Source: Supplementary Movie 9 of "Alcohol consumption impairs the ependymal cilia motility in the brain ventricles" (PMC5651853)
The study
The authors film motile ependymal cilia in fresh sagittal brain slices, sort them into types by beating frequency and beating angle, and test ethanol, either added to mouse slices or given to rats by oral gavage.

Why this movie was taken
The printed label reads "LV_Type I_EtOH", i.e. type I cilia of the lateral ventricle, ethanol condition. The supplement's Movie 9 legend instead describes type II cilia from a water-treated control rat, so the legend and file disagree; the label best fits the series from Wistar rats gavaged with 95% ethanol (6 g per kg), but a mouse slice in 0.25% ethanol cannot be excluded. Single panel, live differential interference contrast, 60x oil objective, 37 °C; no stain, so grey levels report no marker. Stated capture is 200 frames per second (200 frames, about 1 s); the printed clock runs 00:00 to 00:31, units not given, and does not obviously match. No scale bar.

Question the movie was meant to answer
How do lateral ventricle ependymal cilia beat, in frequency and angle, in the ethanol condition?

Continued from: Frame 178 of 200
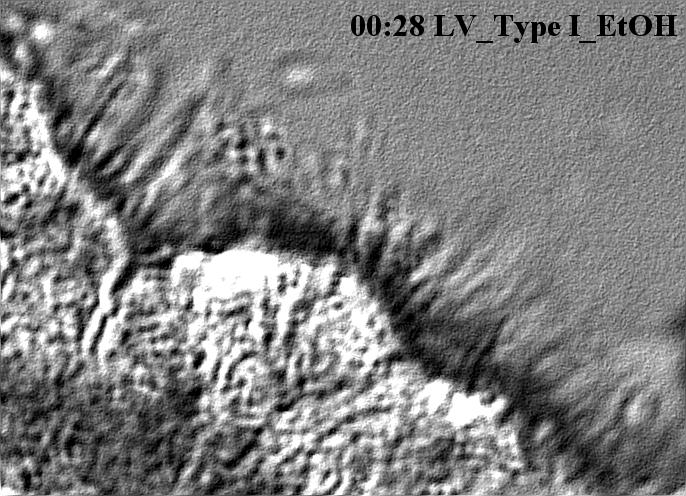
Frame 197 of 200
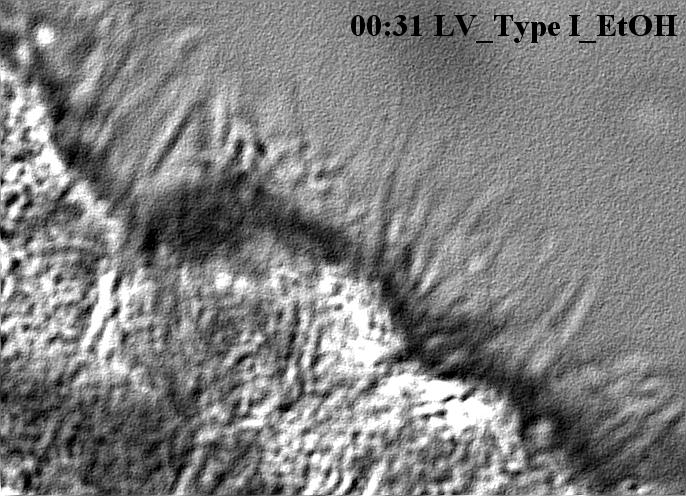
The ependymal cilia are still beating near the end of the movie, and the dome beneath them abruptly changes appearance. The notch cilia go from a slanted fan to rings and dots, then chains of dots, faint loops and finally long straight shafts. The crest cilia meanwhile lean down the slope and rise again into a tall fan, so dynein-driven bending continues in both groups.

The dome's bright cell edge and tissue texture, steady until just before the last view, are then replaced by a dark, smooth shadow beside the notch. One frame earlier a large, granular body, clearly bigger than the red cells seen before, lay in the lumen beyond the cilia: probably a granular cell such as a leukocyte, or a clump of cells or debris. It is gone when the shadow appears, so that body, or another passing out of focus, is the likeliest cause, though one sighting cannot link them. Local tissue movement remains possible, so "the border holds still" no longer applies here. Cell swelling this fast is unlikely.

The movie shows sustained, reversible motility in the ethanol condition. Without confirmed timing, a side-on stroke and a matched control, it cannot show whether ethanol changed frequency or angle.

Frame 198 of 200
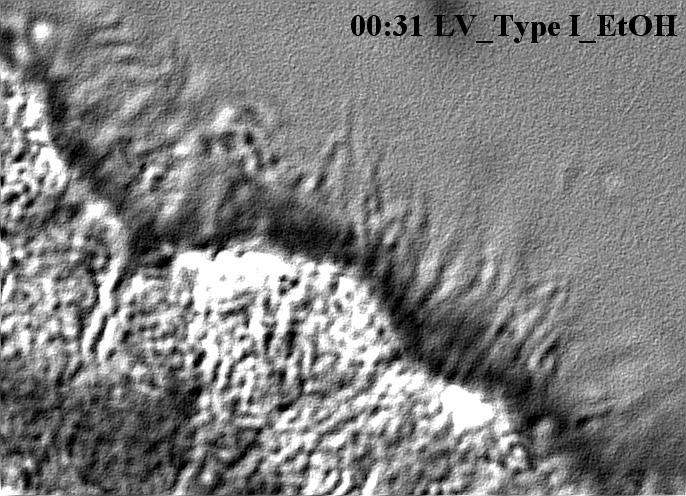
The dome's ependymal cells are intact beneath the cilia: their bright border and granular texture return within one frame, replacing the smooth shadow. So quick a recovery argues against swelling or lasting displacement. It favours a loose cell or fragment passing out of focus over the dome, as probably happened at the left flank, although a brief local focus shift remains possible. My last note's doubt about the steady border therefore applies only to that moment.

The cilia themselves change posture on both sides of the dome in the same step. Left-flank shafts go from long and straight to wavy, crosswise strands, while the tall crest fan and the slanted shafts down the slope become a row of shorter, gently curved cilia. Dynein-driven bending probably accounts for both, and here the two groups bend together, which again speaks against a fixed offset between them. Rings and dots persist over the dome, probably cilia seen end-on. Ethanol's effect on frequency or angle remains unmeasured.

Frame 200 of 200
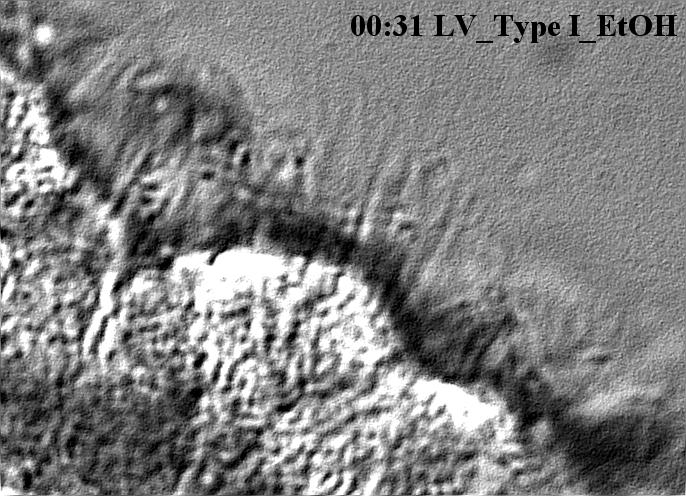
The ependymal cilia are still beating as the movie ends, and the groups on either side of the dome are out of step again. The left-flank cilia go from wavy, crosswise strands to a long, straight fan while the crest cilia fold into a compact, knobbly row. The crest cilia then rise as thin, upright shafts while the notch tuft breaks into short segments and dots. A rounded, shaded patch now lies over the outer notch cilia, perhaps another loose cell out of focus, so part of that tuft's change may be masking.

Over the whole recording the crest cilia do have a rhythm: their posture repeats about every 3.3 to 3.8 frames, tall at two points of the cycle and folded in between, as expected if each cilium stands upright once in each stroke. Cilia down the slope follow it weakly, but the notch tuft does not, which supports separate rhythms rather than a fixed offset. At 5 ms per frame this would be about 53 to 60 Hz. However, bodies in the fluid cannot be followed between frames, so wider spacing may be hiding whole cycles.

Cilia in the ethanol condition thus stay motile throughout, with no visible decline. Whether ethanol altered their frequency or angle needs confirmed timing, side-on strokes and a matched control.

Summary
Ependymal cells of the lateral ventricle wall carry motile cilia, in which dynein-driven sliding of microtubule doublets becomes bending, and repeated strokes push cerebrospinal fluid along the wall. At the start (frame 1, clock 00:00) long cilia fan from the notch while those on the dome's crest form a compact, knobbly row; one frame later both have changed posture. By frame 16 (00:02) crest shafts stand upright, and bent and extended postures keep recurring to the end (frame 200, 00:31), with no visible decline. The crest cilia repeat their posture about every 3.3 to 3.8 frames, while the notch tuft keeps no detectable step with them. Rings and dots recur over the dome (frames 20, 86, 178), probably cilia seen end-on.

Loose bodies pass through the lumen, some clearly shaped like red blood cells (frames 16, 84, 114, 147) and one large and granular (frame 196). Smooth shadows briefly cover the left flank (frame 43, 00:06) and dome (frame 197), but the cell border returns intact both times, so passing cells or fragments are likelier than swelling. The clock's units are unstated, and in the paper's mouse movies it simply counts one unit per frame, so it is not a dependable time base; capture at 200 frames per second would make the movie about one second.

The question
Partly. Type I cilia in the ethanol condition beat throughout with large, reversible changes of posture, as frames 1–2, 38–41 and 198–200 show. The crest patch has a rhythm of about 0.27 cycles per frame, rising to 0.30 late on. At the stated 200 frames per second that is about 53 to 60 Hz, at or just below the 60 Hz minimum the paper uses for type I. I would not call this the beat frequency yet: bodies in the fluid cannot be followed from one frame to the next, unlike in the mouse movies, so the frames may be more widely spaced and the true rate hidden by undersampling. The matching type I control file gives a patch at 0.38 cycles per frame (76 Hz at that rate), but the type II files go the other way (0.13 in the control, 0.30 with ethanol), so these single patches do not show an ethanol effect. I cannot give an angle: a strand lying low over the dome (frame 153) hints at a wide swing, but no cilium was followed between extremes, and many strokes seem to leave the focal plane.

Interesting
1. Cilia within a tuft can look aligned (frame 178), and the two halves of the crest patch share one rhythm, yet the notch group does not follow it and the slope follows only weakly. Coupling may be strong locally and weak between cells. I am fairly sure that crest and notch lack a shared rhythm here, less of the cause, since strokes toward the viewer could hide a rhythm in the notch. Faster imaging with phase maps, in fluids of different viscosity, would test it.

2. Rings and dots recur over the dome (frames 120, 145, 178), suggesting that its cilia beat partly toward the viewer, perhaps because basal bodies are oriented differently there. Rat ependymal cilia beat almost in one plane in other work (PMC3555703), so a turned plane would do this. I am fairly confident they are end-on cilia, less about basal bodies. Focal stacks during beating, then basal body and basal foot staining, would test this.

3. Loose cells pass close to the cilia (frames 64, 147, 196), and could load or deflect them, or simply be carried past. I am confident that bodies pass, but any mechanical effect is a guess. Tracking beads of several sizes alongside single cilia, with and without washing, would test it.

